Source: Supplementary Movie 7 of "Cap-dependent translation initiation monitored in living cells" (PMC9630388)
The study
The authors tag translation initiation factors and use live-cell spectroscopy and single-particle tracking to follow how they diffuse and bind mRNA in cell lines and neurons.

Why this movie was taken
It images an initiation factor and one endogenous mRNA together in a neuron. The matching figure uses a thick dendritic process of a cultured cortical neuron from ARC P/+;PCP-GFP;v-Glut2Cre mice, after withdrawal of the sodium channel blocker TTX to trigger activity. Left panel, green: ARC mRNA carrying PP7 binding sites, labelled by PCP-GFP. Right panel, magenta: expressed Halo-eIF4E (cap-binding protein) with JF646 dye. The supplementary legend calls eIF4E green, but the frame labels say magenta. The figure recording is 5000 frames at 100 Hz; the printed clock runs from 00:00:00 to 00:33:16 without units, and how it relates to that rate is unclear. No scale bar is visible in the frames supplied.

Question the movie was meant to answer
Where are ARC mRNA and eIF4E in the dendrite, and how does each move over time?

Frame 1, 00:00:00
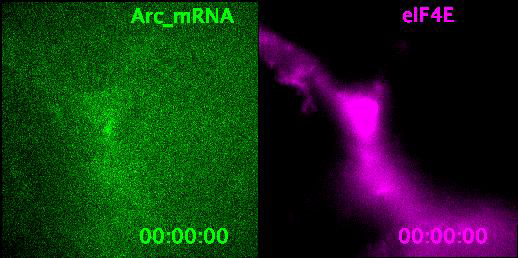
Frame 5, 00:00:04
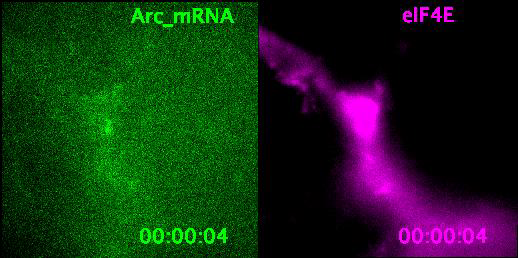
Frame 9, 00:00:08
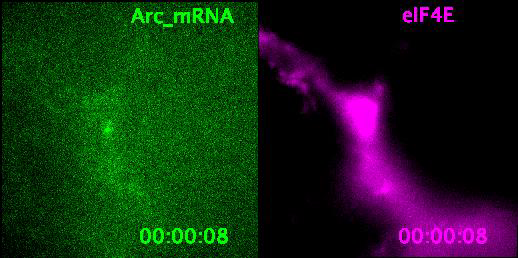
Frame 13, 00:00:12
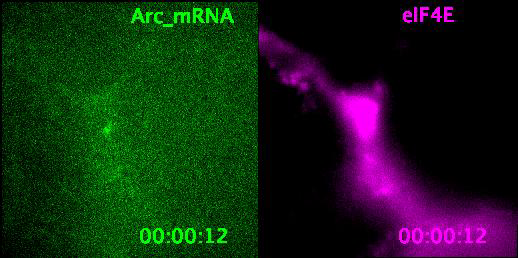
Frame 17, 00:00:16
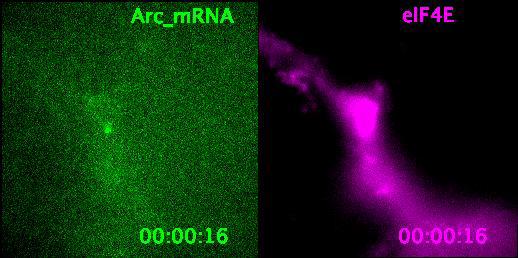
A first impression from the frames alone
ARC particle stays docked beside a lasting eIF4E focus. Seen: the main PCP-GFP spot stays within a fraction of its own width for the whole recording. On the shared cell outline it lies within about one spot width of the wedge's eIF4E focus, which outlasts its surroundings. The other eIF4E foci along the process have no comparable ARC spot. Known: eIF4E binds mRNA caps and also enters repressive granules with 4E-T, and dendritic Arc mRNPs often rest. Inference: this could be an ARC RNP holding several eIF4E copies, a shared docking or translation site, or a granule storing capped but silent mRNA. A thick spot, or a lysosome glowing in both channels, would look the same.

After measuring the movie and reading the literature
Two still ARC spots near an eIF4E focus
In one dendrite two ARC mRNA spots stay almost still; the dimmer one, not the bright one the first reader followed, lies nearest the lasting bright point of the cap-binding protein eIF4E, and the paper already reports two stationary ARC mRNAs inside this eIF4E-rich area.

What cannot be tested comes first: this is one dendrite, without Halo-only, volume-dye, cap-dead or nascent-peptide controls. The movie can show where the two labels sit, not whether ARC binds this eIF4E or is translated there.

The first reader saw an ARC particle resting beside a lasting eIF4E focus. The resting is real: the bright ARC spot's centre stays within about 1 px, less than half its width. That is ordinary, since labelled Arc mRNPs alternate runs and rests, and if the stated 100 Hz applies the file lasts only about 20 s.

The pairing needs changing. A second, dimmer ARC spot lies 7.8 px from the bright one and is not merely its halo. The eIF4E focus is hidden by display clipping early. In the five blocks after frame 1000 it lies on average 1.0 px (range 0.6-1.7) from the dim ARC spot and 8.0 px, about 0.64 µm, from the bright one. So 1 of 2 ARC spots is at the focus. Random pairs in the wedge match as well in 0.2% of draws, but that test was chosen after looking and assumes exact alignment. A 2-3 px error would weaken it to roughly 3-11%, and the cell outline cannot exclude 2 px.

Other results count against a firm claim. After about frame 600 the green signal at the focus is only 1.4 standard deviations above what eIF4E structure predicts elsewhere in the cell; it is clear (10.7) only in frames 200-600, when red is partly clipped. The two signals do not fluctuate together. The focus outlasts the upper wedge, but another focus and the thick lower process last as long. A weak eIF4E peak near the bright spot is no better than a control position. Five other eIF4E foci show little ARC signal, as the reader said.

Movie 8 shows 4 of 4 bright spots in both colours, but its colours share noise (r = 0.95) and cannot serve as an independent repeat. Three eIF4E-only movies have no ARC channel.

The source paper already reports two stationary ARC mRNAs in this eIF4E-dense area and draws both in Fig. 6c, the upper in the brightest zone. Its inference of translation initiation is not tested by this movie. eIF4E granules in neuronal processes are known and depend on ongoing translation. What is left is which spot lies nearer the focus, in one pair: a lead, not a finding.

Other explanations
1. Thick or dense cytoplasm producing the eIF4E focus and part of the late green at A2, with no RNA binding (about 35%). For: wedge is thick, high-pass r 0.25-0.37 between channels away from ARC, late excess only 1.4 sd. Against: early A2 excess 10.7 sd; late ring asymmetry around A1.
2. Chance neighbours in a small crowded wedge (about 15%). For: 3.8% of late wedge pixels lie within 2.1 px of the focus, 13.7% within 4.1 px and 40% within 8 px, so A1's nearness means little. Against: the pair null of 0.2%, though post hoc.
3. Autofluorescent lysosome in both channels (about 8%). For: immobile, one place. Against: A1, brighter in green, has no proportional red spot. Different fading in the two channels does not exclude it, because the measured windows and display clipping differ.
4. Optical bleed-through between cameras (about 2%). Against: A1 has no matching red spot; bright red foci elsewhere give little green.
Misregistration is a modifier of all of these and not a separate cause: 2-3 px would remove the significance of A2's match but would not put A1 on the focus. The authors calibrated with beads.

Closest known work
Nearest: PMC9630388 (source, opened): same dendrite, same two static ARC mRNAs in the eIF4E-dense area; left over is only which spot lies nearer the focus and by how much. PMC5744441 (opened in passages): eIF4E granules in human neuronal processes, diminished by cycloheximide and read as storage and translating granules; no live ARC pairing. PMC10946522 (opened in passages): PP7-labelled Arc mRNPs in live proximal dendrites alternate run and rest, so resting is expected; no eIF4E. PMC11275876 and PMC4290588: openings only, not opened.

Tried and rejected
Outline registration as a precise check: too broad to settle 2 px. Co-fluctuation of ARC spots and focus: r -0.15 to 0.06 between ARC and focus channels, uninformative. Discrete eIF4E spot under A1: no better than control. Prediction of green from red structure: rules out volume alone for A2 in frames 200-600 but not later. Movie 8 co-movement (r 0.54-0.87) and co-fluctuation (r 0.59-0.80): rejected because background noise in the two colours correlates at 0.95. Movies 2-4: late eIF4E peaks within 2 px of early ones in 4/5, 8/18 and 14/22, but some detections lie outside dendrites or may be printed clock. My draft's tighter distance (0.3-0.9 px) and its bleaching argument against lysosomes are withdrawn. Clock: it advances 1 per frame, so at the stated 100 Hz 2000 frames would last about 20 s (inference; the link between file and rate is unclear).

